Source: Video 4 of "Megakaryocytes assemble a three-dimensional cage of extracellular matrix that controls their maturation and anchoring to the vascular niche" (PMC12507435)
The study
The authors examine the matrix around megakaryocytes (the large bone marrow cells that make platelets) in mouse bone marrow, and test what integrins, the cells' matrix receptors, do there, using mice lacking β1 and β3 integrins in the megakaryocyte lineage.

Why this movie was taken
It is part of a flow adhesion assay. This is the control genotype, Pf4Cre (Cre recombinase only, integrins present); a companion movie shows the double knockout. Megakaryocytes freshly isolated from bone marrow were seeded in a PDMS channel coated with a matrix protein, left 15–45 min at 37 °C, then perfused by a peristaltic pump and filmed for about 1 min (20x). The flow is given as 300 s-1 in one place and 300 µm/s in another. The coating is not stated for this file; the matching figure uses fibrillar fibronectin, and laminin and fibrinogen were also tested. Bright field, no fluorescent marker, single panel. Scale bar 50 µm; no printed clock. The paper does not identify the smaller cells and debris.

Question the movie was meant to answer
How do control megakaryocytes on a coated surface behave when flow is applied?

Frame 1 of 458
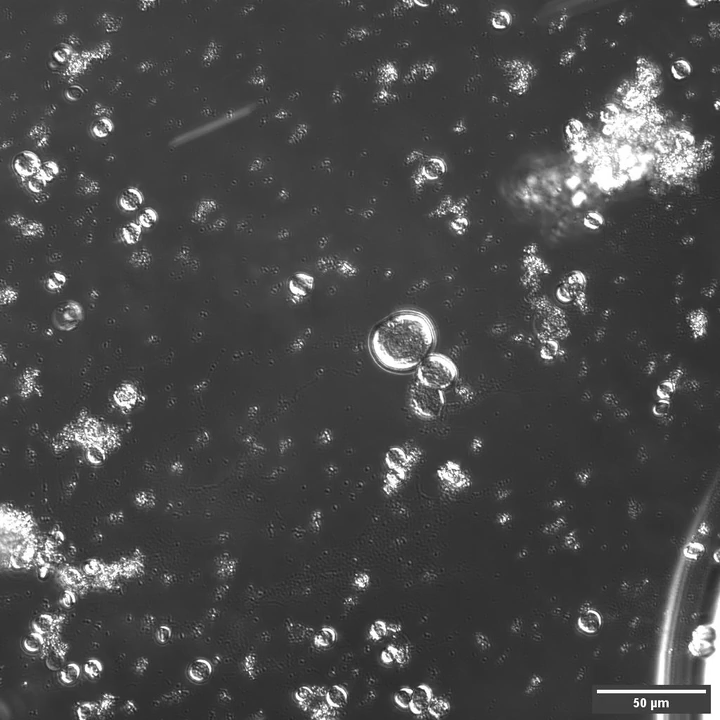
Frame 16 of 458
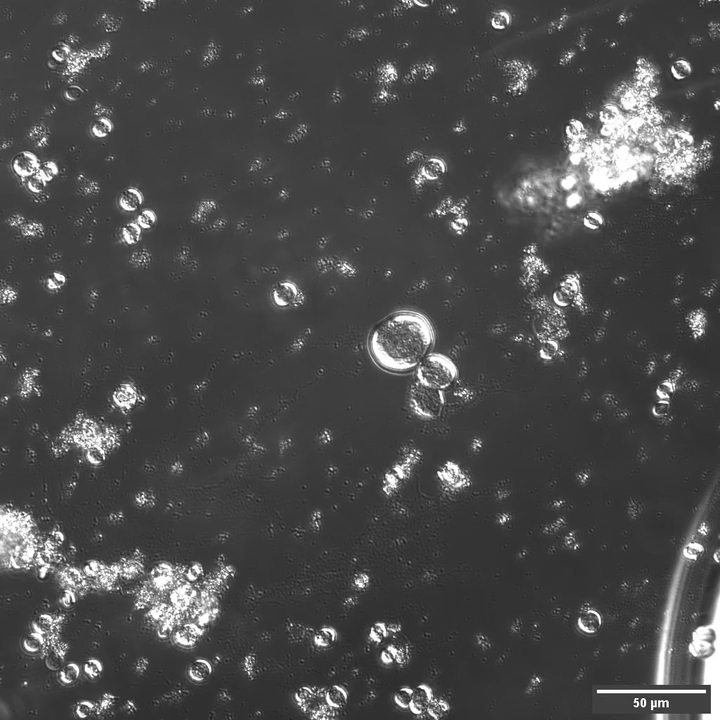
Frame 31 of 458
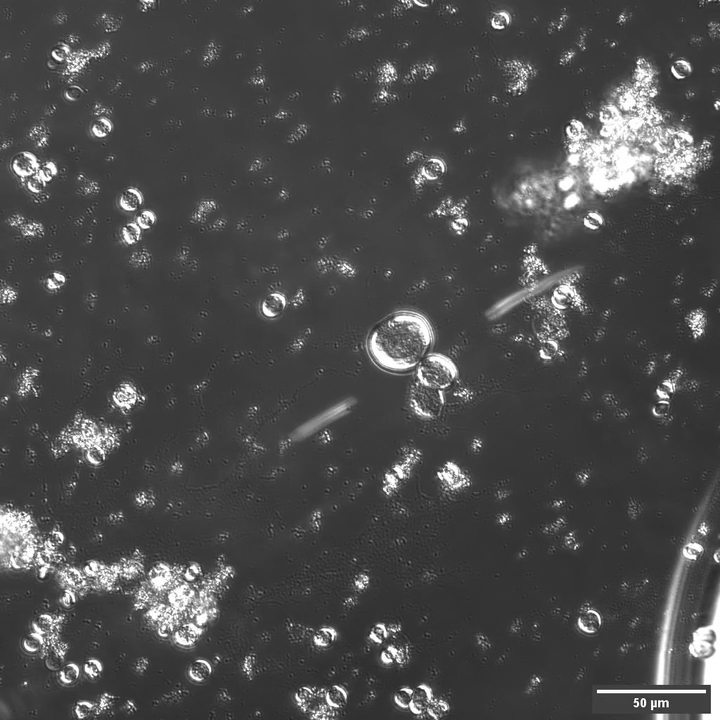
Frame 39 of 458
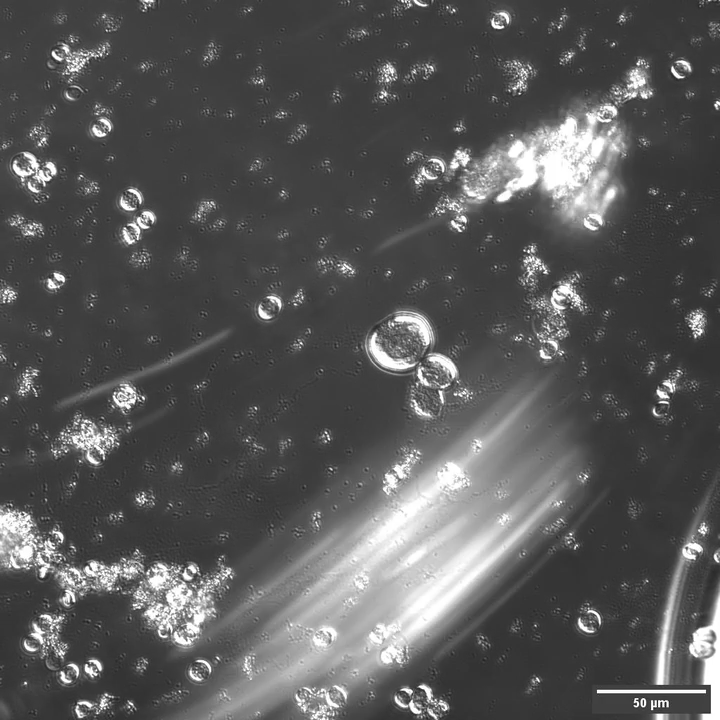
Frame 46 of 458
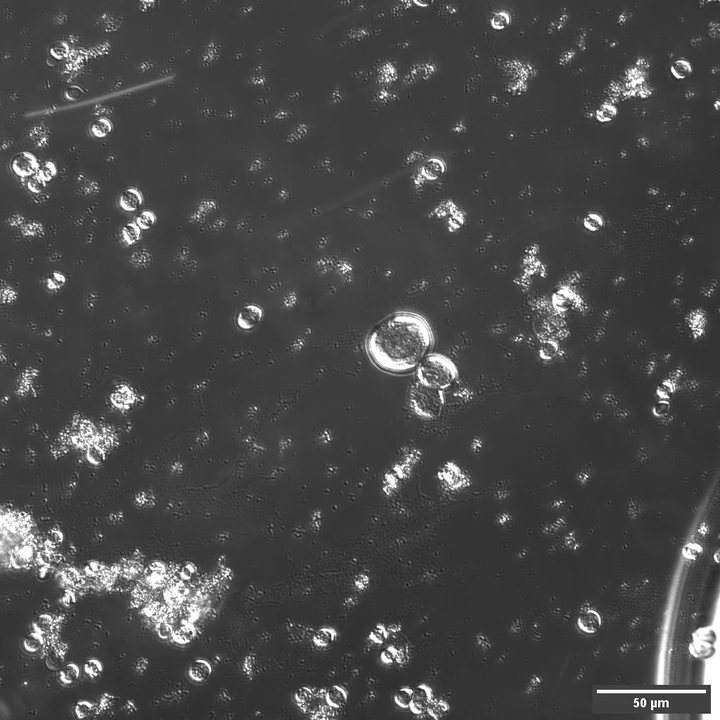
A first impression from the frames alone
The attached megakaryocyte creeps about 7 µm downstream and separates from companions that stay fixed. Seen: both borders of the megakaryocyte end about 7 µm downstream, in small steps with a pause of about 13 s at the upstream border (frames 286-384). The companions and nearby granules hardly move, and the gap to the neighbour widens by about 5 µm. Retention is therefore not a fixed hold, and an assay scored as attached or detached would miss this state. Known: drag and torque rise with cell size, and integrin bonds turn over under load. Inferred: the large cell may slip by bonds breaking and re-forming, or may slowly roll. A sphere about 30 µm across that rolls 7 µm turns by only about a quarter to a third of a right angle. Its contact with the neighbour gives way before the companions' hold on the surface does.

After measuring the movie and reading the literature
One 'attached' megakaryocyte shifts downstream under flow
One platelet-making cell that the study shows as staying attached under flow is in fact displaced about 7 µm (roughly a quarter of its width) downstream and away from its neighbour; whether it slips, rolls or leans was not tested.

The test that would decide this finding cannot be run: flow never stops in Video 4, the underside of the cell is not imaged, and there is one control megakaryocyte. What follows is about that one cell.

A megakaryocyte that stays in the field under flow is taken to be held by its integrins. The first reader saw that this one does not quite stay put, and the pixels agree. Both borders end about 7 µm downstream, while registered surface features shift by no more than 0.1 µm. The two companions move 1 µm or less. The separation is less certain: 3.3 µm from tracked displacements, 6-7 µm from the dark band. The pause near frames 286-384 is real. The upstream border also shows brief backward readings of up to 0.8 µm.

The megakaryocyte is not alone. Of 39 other well-matched objects, 12 moved more than 1 µm downstream, 24 did not move that far, and 3 gave upstream matches that are probably errors. The fastest movement coincides with longer streaks of passing particles, so with rising flow. Passive displacement by drag of a poorly spread cell is the simplest account and needs no integrin-specific behaviour.

Video 5 supplies a partial control for leaning. As flow dies there, 27 of 51 small adherent cells recoil upstream by more than 0.3 µm and none goes the other way, with fixed features still. Four of 51 keep a net downstream shift above 0.5 µm. So this assay contains much reversible lean and a little lasting slip. The megakaryocyte's shift is five times the largest recoil and its borders move together, which favours movement of the contact; its size, teardrop shape and changing interior keep a large lean or a partial roll open. I give contact movement 0.55. Bond turnover is untested. In Video 5 the knockout megakaryocyte is gone within one image interval, so genotype dependence is untested too.

The paper prints this cell in Figure 5C, where the shape change and gap are visible, but says only that control cells remained anchored and counts adherent cells. The remark that such scoring misses displacement is fair, for one cell. The nearest paper I opened, PMC4761988, has megakaryocytes rolling and elongating on VWF at much higher shear. What is left as new is a few-micrometre shift of one retained megakaryocyte on a matrix coating at low shear: a real observation of modest interest.

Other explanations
1. Elastic or viscoelastic lean over a fixed hidden footprint (0.4). For: 27 of 51 Video 5 cells recoil; teardrop shape; motion slows after the rise in flow; small reversals. Against: size, both borders moving equally, no visible upstream tail. Test missing: flow stop.
2. Rolling (0.25, within the contact-movement account). For: texture loss. Against: core moves 11-13 px, upstream rim 14-16, downstream rim 17-18, but results change with step size, so inconclusive.
3. Stage drift (<0.01): excluded, a check.
4. Focus drift with oblique illumination (0.03): round cells at (430,170) and (590,620) move only about 0.5 µm.
5. Active migration or blebbing (0.05): motion is downstream and flow-timed; the clear lobe could be a bleb, untested.
6. Chamber or boundary deformation (0.03): the boundary moves 5 µm but surface features do not. Cumulative correlation 0.98 is expected for two monotonic curves; 5-image increments give 0.37. It could change local flow.
7. 'Drag rises with size' as the reason this cell moves and its companions do not: untested, n = 1; small objects moved too.

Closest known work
Nearest opened: PMC4761988 (passages). Megakaryocytes on VWF-coated walls adhere, roll or translocate, elongate and break at wall shear >1800 s-1 (it cites Dunois-Lardé 2009, not opened). Same: an adherent megakaryocyte moves along the wall under flow. Differs: VWF, high shear, captured from flow. Left as new: a few-µm displacement of one retained, pre-seeded, integrin-competent megakaryocyte on a matrix-coated surface at about 300 s-1.
PMC12507435 (source, opened): same cell, called anchored.
PMC11592243 (passages opened): Dictyostelium; the adhesion-defective mutant moves mainly along the flow. Differs: crawling amoeba.
PMC7013535 and PMC11894259 (not opened, abstract openings only): catch-bond rolling model; fibronectin beads on αvβ3 in flow.
Open-access search only; absence elsewhere not established.

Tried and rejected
Stage drift (rejected). Counting 458 frames as independent (61 distinct images). Chained frame-by-frame tracking underestimates slow motion (11 against 15 px), so direct matches and borders are used. The first small-cell count (77 tracks) included weak matches; replaced by 39 strict direct matches. Core-versus-rim speed to separate roll from slide: inconclusive. Cumulative correlation with the boundary: uninformative. A creeping megakaryocyte in Video 5: none remains. Streak lengths as a flow measure: noisy, particles lie at different heights.

